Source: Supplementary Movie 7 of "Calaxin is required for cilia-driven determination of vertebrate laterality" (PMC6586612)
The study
Calaxin, encoded by Efcab1, is a calcium-binding protein associated with outer dynein arms, the motors of cilia and flagella. The authors made mice and zebrafish lacking it and examined their cilia and sperm flagella.

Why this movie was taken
It is one of a pair (Movies 7 and 8) following the beating of cilia on pieces of mouse trachea, kept in culture medium, by means of fluorescent beads attached near the tips of cilia. The pair compares Efcab1+/- with Efcab1-/- mice. This is probably the Efcab1+/- control, judging by order only; the genotype is not printed. Single panel, greyscale fluorescence: bright spots are beads (1 µm in the flow assays), and cilia are not labelled. Not every bead need be attached to a cilium. High-speed camera, 200 frames per second according to the methods; playback speed is not stated and no clock is printed. The scale bar has no stated length.

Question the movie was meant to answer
How does a bead attached to a tracheal cilium move over time, along what path, how fast and how regularly?

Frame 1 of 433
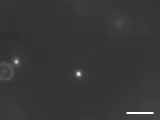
The airway epithelium of the mouse trachea carries multiciliated cells, each bearing a few hundred motile cilia that sweep mucus and trapped particles toward the throat. In each cilium, dyneins anchored on the nine doublet microtubules walk along the neighbouring doublets; because the doublets are tethered, sliding becomes bending. Outer-arm dyneins supply much of the power and set beat frequency, while inner arms mainly shape the bend. In other work, a tracheal cilium makes a fast, extended effective stroke and a slower recovery stroke, bent closer to the cell surface. Calaxin binds calcium and associates with outer arms, so its loss could alter the frequency, path or regularity of the beat. This tissue is probably the Efcab1+/- control, with one working gene copy.

The cilia themselves are unlabelled, so a bead stuck near a tip must report the stroke. Two beads lie sharply in the focal plane, the brighter one standing alone and the other beside a bead spread into a ring by defocus; a fainter blur marks another, so the beads sit at different heights. One instant cannot show which are attached, or whether any cilium is beating; a repeated, closed path would argue for attachment, steady drift for free flow.

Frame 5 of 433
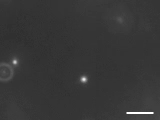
The bright bead behaves as if carried on a beating cilium nearing the end of one sweep, though a full cycle is needed to prove attachment. It travels one way along a nearly straight, slightly curved path, about 0.3 of the scale bar; it slows over the last two steps, the final one about a third of the largest. Such slowing fits a shaft approaching its turning point, where in the usual model the active dyneins switch from one side of the axoneme to the other. The bead also broadens, so it is probably changing height as the shaft tilts or bends. Whether this is the effective or recovery stroke cannot yet be told.

The smaller sharp bead shifts slightly in a different direction, and the blurred bead in another, so neither tissue drift nor one uniform current explains all the motion. If each movie frame is one camera frame, this took 20 ms, a fraction of a typical tracheal beat.

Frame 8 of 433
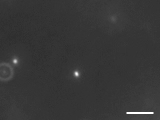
The cilium, if it carries the bright bead, has reversed: the bead stops its earlier advance at about frame 5, doubles back and accelerates away from the turning point. It covers just over a third of the scale bar in about 15 ms if each frame is one camera frame, and its fastest step comes two frames after the turn. The way back is not the way out: it first runs sideways, then bends onto a line beside the earlier track, and its smear during exposure turns with it. Reversal onto a separate path is what dynein switching between the two sides of a bending shaft could produce, though I cannot yet name the stroke. The bead also sharpens, so its tip has probably moved closer to the focal plane.

The out-of-focus bead travels about a quarter of the bar in a broadly similar direction and also speeds up, while the small bead barely shifts and the ring stays nearly still. Two cilia may be beating roughly in step, as neighbouring airway cilia often do through fluid coupling, but a local pulse of flow could also move both beads. Attachment remains unproven.

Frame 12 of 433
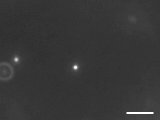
The cilium presumed to carry the bright bead is probably losing speed toward another turning point. The bead covers nearly a quarter of the scale bar, each step shorter than the last, the final one about a third of the first. Its rounder image reflects less motion smear, so it need not mean a change in height. A second slow phase suits a beating shaft, with dynein-driven sliding spent against elastic bending and viscous drag, but no closed loop has yet appeared.

The out-of-focus bead does the opposite: it creeps, turns sharply, then accelerates about fivefold, travelling roughly 0.7 of the bar overall. A cilium entering its fast effective stroke could do this, though that is a guess. One bead slowing while the other sprints on a different heading argues against my earlier shared pulse of flow, and against close synchrony; a phase lag between cilia, as in metachronal waves, or separate local currents remain possible. The small bead creeps slightly and the ring barely moves, so neither reports a full stroke here.

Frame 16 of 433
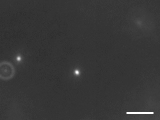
The cilium presumed to carry the bright bead passes through a turning point and starts back. The bead almost halts, then leaves on a nearly opposite heading and speeds up roughly ninefold before its pace levels, covering about a fifth of the scale bar. Stopping and reversing within about 10 ms, if each frame is one camera frame, fits dynein activity switching sides of the axoneme, with stored elastic bend perhaps helping the restart. This strengthens the case for attachment, though a closed loop is still needed. Slow phases near frames 5 and 13 would suggest about 12 Hz if they mark the two ends of a beat with equal halves, a guess that later cycles can test.

The out-of-focus bead's sprint fades almost to a stop before it moves on, so the two remain out of phase. The small bead and ring creep in the same general direction, probably in local flow or carried together on nearby cilia.

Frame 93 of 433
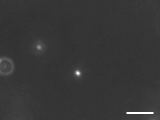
The cilium carrying the bright bead is beating steadily, because the bead now completes the closed loop earlier notes were waiting for and occupies the same small area as in frame 16. Attachment is therefore very likely. The narrow path is about half a scale bar long and takes about 15 frames, or roughly 13 Hz if each is one camera frame, close to my earlier estimate. The two legs last about equally long, but the bead peaks faster on the one leaving the more blurred turning point, so dynein forces and drag probably differ between strokes. The faster leg may be the effective stroke, though the bead's load could alter its speed.

The dimmer bead, probably the small one that lay beside the ring, rocks nearly in step but does not close its path, advancing about a tenth of the bar in this beat. It probably floats in fluid pumped by the cilia. The out-of-focus bead has left view, so its earlier sprint was probably flow, not a stroke.

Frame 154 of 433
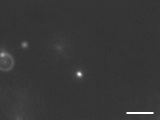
The cilium is keeping a steady beat: the bright bead again closes a narrow loop about half a scale bar long in about 15 frames, near 13 Hz if each is one camera frame. The bead is also at almost the same point as in frame 93, as four such beats would predict. The separate outward and return paths mean the shaft bends differently on its two strokes. The leg leaving the blurred turning point still peaks faster.

The ciliated surface is also moving fluid. A bead newly seen near the ring surges nearly 0.4 of a bar in this beat, mostly during the cilium's faster leg, then nearly stalls. Another drifts past more slowly and out of focus, probably the dimmer bead from before. Their shared drift runs largely across the loop and slightly against the faster leg, weakening my guess that this is the effective stroke. Neighbouring cilia at another phase probably contribute to the flow.

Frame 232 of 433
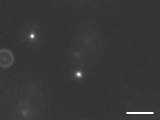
The cilium is holding its rhythm and path: its bead again traces a loop about half a scale bar long, still fastest leaving the blurred turning point, and sits almost where it did in frame 154. Five beats in 78 frames would mean about 12.8 Hz at 200 frames per second, against 13.1 Hz for the previous stretch, so dynein switching is probably repeating with little drift.

The flow around it is pulsed and uneven. The bead first seen near the ring came into sharp focus around frame 166, veered aside, then shot forward again around frames 175–180, fast enough to smear. It covered over a bar in about two beats, then lost focus and slowed to about 0.3 bar per beat; it is now the faint bead beside the cilium. It was probably swept briefly into a faster layer, perhaps close to neighbouring tips. A second, sharp bead nearer the ring slips back slightly, surges about 0.4 of a bar through the faster leg and the following turn, then begins to reverse, gaining about a quarter of a bar per beat. Inertia is negligible at this scale, so net gain needs strokes that differ in shape, height or phase. Which leg is effective remains unresolved.

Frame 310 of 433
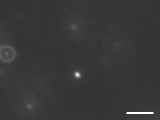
The cilium keeps nearly the same tempo, but its sweep has begun to lengthen while the epithelium goes on transporting fluid past it. Its bead lies almost where it did in frame 232, five beats earlier, or about 12.8 Hz if each frame is one camera frame, slightly slower than in the first third of the movie. Its loop has grown from about 0.56 to 0.62 of a scale bar, nearly all of it beyond the blurred turn while the sharp turn stays put, and for a time the two legs lie closer together. Dyneins therefore keep switching on schedule, with no sign of fatigue, but the bend or tilt of the shaft is not strictly fixed.

The sharp free bead is carried about 1.6 bars and out of focus. It gains about a quarter of a bar in this beat, close to the earlier rate, and nearly stalls around the sharp turning point. A fainter bead advances similarly, while the ring and another blurred bead creep on a different heading, so flow varies with place or height. The quicker drift runs mainly across the loop and only partly against the faster leg, too weak a clue to name the effective stroke.

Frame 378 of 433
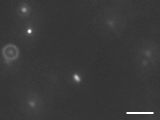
The cilium keeps its tempo but now makes a longer sweep, while its neighbours carry a fresh group of beads past it. Its loop has grown to about 0.65 of a scale bar, against about 0.56 early on, again by reaching farther at the blurred turn while the sharp turn barely moves. Drift of the whole tissue would shift both ends, so the stroke itself, its tilt or the bead's hold on the cilium has probably changed. With the period unchanged, the tip moves faster, most of all leaving the blurred turn. It passes near its frame 310 position around frame 371 or 372, about four beats later, so the rate stays near 13 Hz if each is one camera frame.

The two newly visible beads near the ring are pushed at different times. The upper one surges as the cilium rounds its sharp turn and starts the slower leg, then slips back while the sharper one surges across the blurred turn. That lag fits neighbouring cilia beating out of phase, perhaps a metachronal wave, so surge timing cannot identify this cilium's effective stroke. Both gain about 0.3 to 0.4 bar per beat. The blurred bead above the cilium gained 1.4 bars since frame 310, a similar rate, while the ring barely moves.

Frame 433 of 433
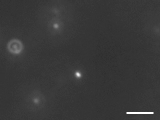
The cilium finishes the movie with a steady tempo and the longer sweep it has now kept for several beats. Its bead is at almost the same point in frame 424 as in frame 378, so three beats took 46 frames, about 13.0 Hz at 200 frames per second. The loop is still about 0.65 of a scale bar long. The two legs last about equally long; the one leaving the blurred turn peaks roughly a third to a half faster, though its average speed exceeds the other's by much less. Force, drag and tilt could all contribute, so this does not measure dynein asymmetry.

The neighbouring cilia keep pumping fluid: the two beads from near the ring have moved about one bar and lost focus. The lower surges before the blurred turn, stalls through the faster leg, then resumes, gaining about 0.3 bar in this beat. The ring and lower blurred bead creep only about 0.3 and 0.2 bar since frame 378, mostly across the loop, so drift does not identify the effective stroke.

One regular cilium probably sets a control baseline; calaxin's role needs the paired movie.

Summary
On this mouse tracheal surface, a cilium carries an attached bead through a steady, cyclic beat. Dyneins slide neighbouring doublet microtubules, tethers turn sliding into bending, and activity presumably switches sides at each turn. The bead reverses near frame 5 and again near frame 13, and the closed loop recurs to the end. It makes 28 evenly spaced beats of about 15.4 frames, varying by only about 2%, with no pause. At 200 camera frames per second, if none were dropped, that is 13 Hz over roughly 2.2 s, dipping slightly to about 12.7 Hz between frames 235 and 310. Tempo holds, but the sweep lengthens from about 0.56 to 0.65 of a scale bar, mostly between frames 270 and 340.

Neighbouring cilia pump the medium. Free beads advance in surges, several close to the beat rhythm, the quicker ones usually gaining about 0.25–0.4 scale bar per beat and one briefly about 0.6, while the ring-shaped, defocused bead moves only about one bar in the whole movie. Effective and recovery strokes remain unidentified. The genotype is probably Efcab1+/-, but nothing in this movie alone shows what calaxin does.

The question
Partly answered: the path and its regularity are clear for one bead, but its absolute speed is not. The bead travels out and back along separate legs of a narrow loop, a little over half and later about two thirds of a scale bar long, slowing and reversing at both ends. One turn is always more blurred, probably because the tip changes height. The leg leaving it peaks roughly a third to a half faster, although the legs last about equally long. Frames 5–8 and 12–16 show the two reversals; the beats ending at frames 93, 154, 232 and 310 show the closed loop. The 13 Hz rate depends on the capture rate, and speed in micrometres on the unlabelled bar.

In the paired Movie 8, one rocking bead follows a less even rhythm, about 23.5 frames per beat with about 11% variation (8.5 Hz at the same assumed rate), and the other beads I followed barely travel. That fits the present movie being the control, but one cilium each cannot represent a genotype.

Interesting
Free beads are pushed in pulses at different phases; around frame 378 two neighbours surge in succession, the upper one in two steps within a beat. This could reflect a metachronal wave. I am confident of the lag, much less of the cause. Imaging labelled cilia alongside dense tracers would test it.

The ring-shaped bead moves far more slowly than most other free beads and on a different heading, whereas one small bead covered over a bar in two beats around frames 161–190 as it passed through focus. They may lie at different heights in sheared flow, or the ring be held by mucus. The contrast is clear, its cause uncertain. Tracking beads by depth, before and after washing away mucus, would separate these.

The sweep lengthens by about a sixth without a lasting change of tempo. The added length lies almost entirely beyond the blurred turn while the sharp turn stays fixed, which argues against tissue drift. A larger bend, a changed tilt seen in projection, or bead slippage remain possible. Imaging the shaft itself, or several bead sizes, would tell them apart.

